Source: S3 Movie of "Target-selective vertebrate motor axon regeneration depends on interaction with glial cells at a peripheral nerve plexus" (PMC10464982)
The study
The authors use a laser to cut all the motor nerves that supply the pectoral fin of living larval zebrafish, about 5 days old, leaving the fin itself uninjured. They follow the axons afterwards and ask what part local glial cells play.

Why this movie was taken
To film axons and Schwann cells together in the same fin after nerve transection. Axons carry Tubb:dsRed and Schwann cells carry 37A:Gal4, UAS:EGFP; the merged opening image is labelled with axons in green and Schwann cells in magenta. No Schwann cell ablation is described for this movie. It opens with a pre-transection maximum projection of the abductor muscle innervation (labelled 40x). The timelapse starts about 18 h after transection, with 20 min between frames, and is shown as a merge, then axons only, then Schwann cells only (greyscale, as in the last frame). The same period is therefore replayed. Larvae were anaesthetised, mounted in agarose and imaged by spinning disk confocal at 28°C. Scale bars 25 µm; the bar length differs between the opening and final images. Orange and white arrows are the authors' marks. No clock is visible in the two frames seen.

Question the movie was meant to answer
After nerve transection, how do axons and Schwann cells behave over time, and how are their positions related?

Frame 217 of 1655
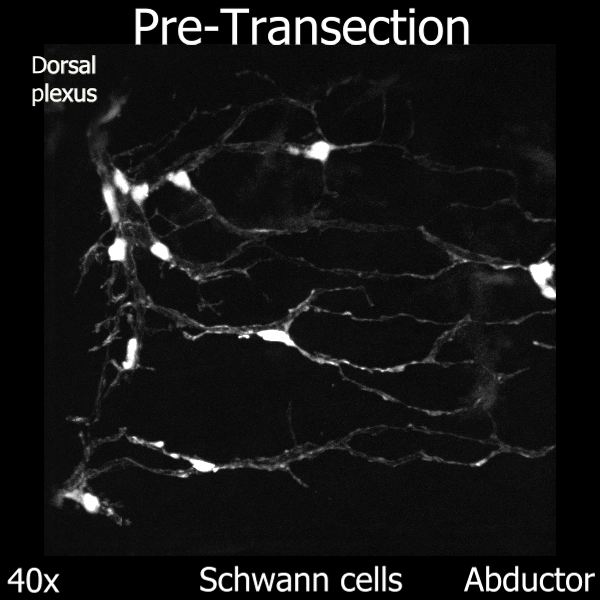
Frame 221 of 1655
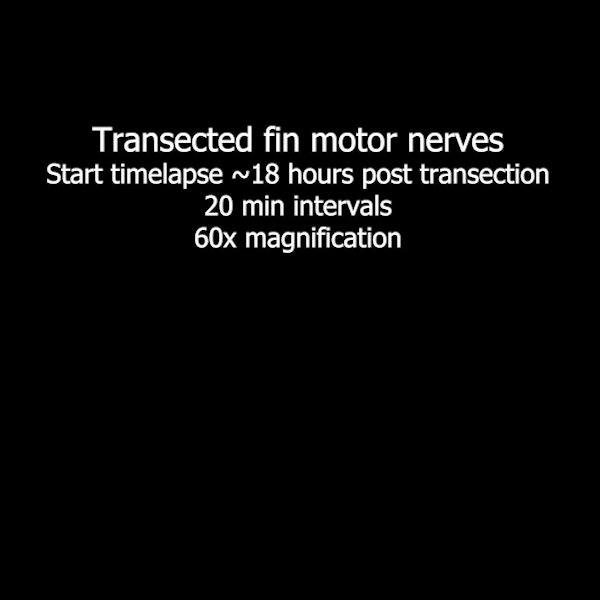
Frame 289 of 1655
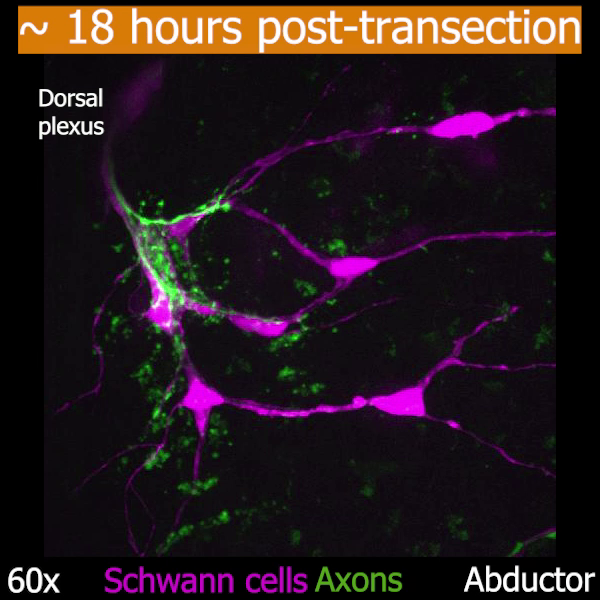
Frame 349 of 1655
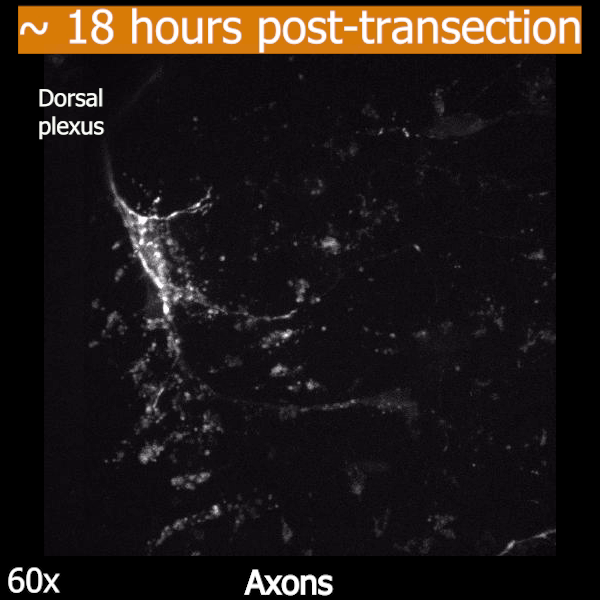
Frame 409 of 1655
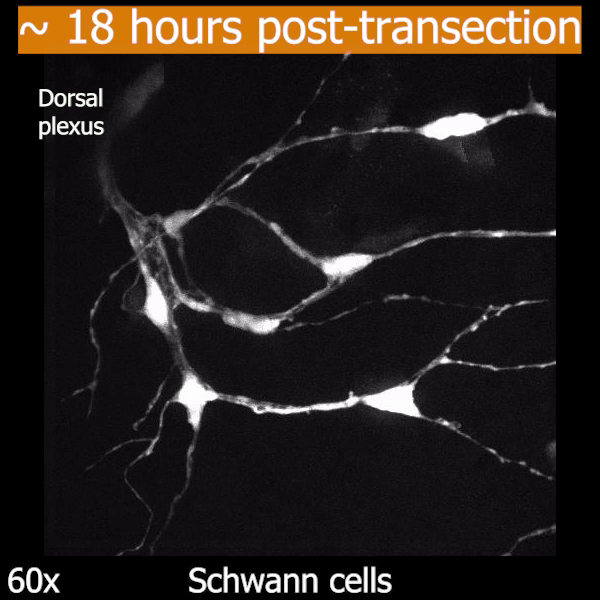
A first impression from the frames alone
A Schwann cell body sits at a junction that held only thin glial process before the cut. Scaling the 40x map to the 60x view with the scale bars and using the plexus cell as origin, the upper distal, lower distal and proximal upper-bundle cell bodies match roughly. The body on the lower arm, about 43 µm from the plexus cell, has no counterpart: the intact fin shows only a faint process there. In the intact fin a body lay near the upper fork, roughly 25-30 µm away, and no body is at that fork after injury. During filming the bodies barely shift for 22 h. Inference: at least one Schwann cell body relocated, or one was lost and another appeared, in the unfilmed 18 h. That would weaken the reading that all cell bodies simply persist in place, and this cell later lies on the route axons use. Late onset of EGFP in an unlabelled resident is the main alternative.

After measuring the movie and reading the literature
A glial cell body changed place after nerve cut
In one zebrafish fin, a Schwann cell body that sat at a nerve fork before the nerves were cut was gone about 18 hours later, and a cell body, perhaps the same one, sat about 28 micrometres further along the branch, where regrowing axons later met it.

The deciding test, following this cell through the unfilmed 18 hours, cannot be run; what follows is one before-and-after comparison in one fin.

After the motor nerves to a larval fin are cut, axons die back but Schwann cells remain, and the paper treats them as a scaffold whose cell bodies 'generally' stay in place. The first reader noticed one body at a junction that looked empty before the cut. I tested this without using the suspect cell as a landmark.

The scale bars (76 and 110 px for 25 µm) and an independent landmark fit agree. Three cell bodies form a triangle whose sides change by 1 to 5 µm. Against that frame, the pre-cut body at the upper fork and the post-cut body at the outer junction are 28 µm apart, picking-error range 22-35; the most forgiving fit still leaves 23. The intact fin has only a thin process where the soma later lies, and the fork is later bare. That is 1 of 7 bodies. Four others match within 5 µm, as the paper says, and two are off by 10-11 µm, which is no more than my worst landmark error. Over the filmed 22 h the junction cell holds its distance to the distal bodies within 1.5 µm, so the change came earlier. The observation stands.

The meaning is less certain. The simplest account, at about even odds, is that the fork cell slid outward. In the one untransected fin shown at 5 and 7 days, ten matched bodies stayed within 9 µm, but it was read by eye, matched by nearness, and gained three bodies. Loss with replacement is the main rival: two more pre-cut bodies are missing here, and denervated Schwann cells die and divide in the cut lateral line. Whether injury caused the change is untested.

The text does not report it, yet Fig 5A's box contains the fork body and Fig 5B shows that fork without one, although the times in 5B do not match the movie's labels. 'Generally' allows an exception, and the tracks persist, so the main conclusions are unaffected. Schwann cells at changed positions after nerve injury are known, as when they follow stray axons in drug-treated larvae. Here the body is in its new place before axons arrive. The other movie opened cannot test it. It is a real but single exception, worth checking with photoconverted cells.

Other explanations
1. The fork cell died or left and another cell (a daughter, or one from elsewhere) took the junction: about 30%. For: two fewer bodies near the plexus; death (TUNEL) and division (filmed at about 10 hpt) of denervated Schwann cells are documented in the cut lateral line (PMC4457030); extra bodies appear in the untransected fin. Against: needs two events on the same arm; no corpse or division was seen.
2. A resident cell was hidden, unlabelled or dim before the cut while the fork cell was lost, or drew back 15-19 µm to become the dim plexus body: about 12%. For: UAS:EGFP can be mosaic; the dim plexus body is nearby. Against: no soma-sized signal at the pre-cut junction; another pre-cut body fits the plexus position within 1-5 µm.
3. The fork or junction remodelled, so landmarks moved and not the cell: about 5%. For: the arm's path shortened and its junction fits badly. Against: soma distance to the lower distal anchor falls from about 60 to 33 µm without any fork landmark.
4. Scale, tilt, mounting or wrong-fin artefact: about 3%. Anchor distances agree within 5 µm and Fig 5A shows the same pre-cut fin.
Separate question: normal development or turnover unrelated to injury cannot be excluded as the cause of any of these.

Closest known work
Nearest: PMC4214607 (opened), zebrafish lateral line neurectomy. Uncut Schwann cell distribution is essentially unchanged from 3 to 8 dpf; cut fish show altered shape and number; in AG1478-treated cut fish, Schwann cells lie at ectopic positions following stray regrowing axons. Same: position change after injury. Differs: there cells follow axons; here the body is at the new site before axons arrive.
PMC4457030 (opened): cut lateral line; Schwann cells die, divide and decline in number, extrusion not seen, overall architecture kept. It supports rival 1; the passages read do not describe soma relocation on an intact branch.
PMC6396928 (opened): motor nerve membrane and shape remodelling, not soma displacement in the passages read.
PMC7957880 (review, opened): shape change and bands of Büngner in the keyword passages.
PMC12956019 (opened): migration transcript signature in mouse muscle Schwann cells; no position tracking in the passages read.
PMC6914761 (abstract only): migration into the sciatic gap.
Left as new: one soma-position change in one uninjured, denervated fin before axon arrival, cell identity unproven. Rosenberg et al. on Schwann cells and motor axon regrowth was not retrieved by search.

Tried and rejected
Scale or registration error for the 28 µm miss: rejected by anchor distances and three fits. General sliding of somata: dropped, because the 10-11 µm offsets of two neighbours equal the worst landmark error. Drift in the timelapse: present (7-9 µm), common to all bodies. A dim pre-cut soma at the junction: none of soma size. A repeat in S4: only static Schwann cell stills. Functional role of the junction cell: axons on the middle-track link reach it by about +8 h and lower-arm axons around +16 h; whether it guides them is untested.

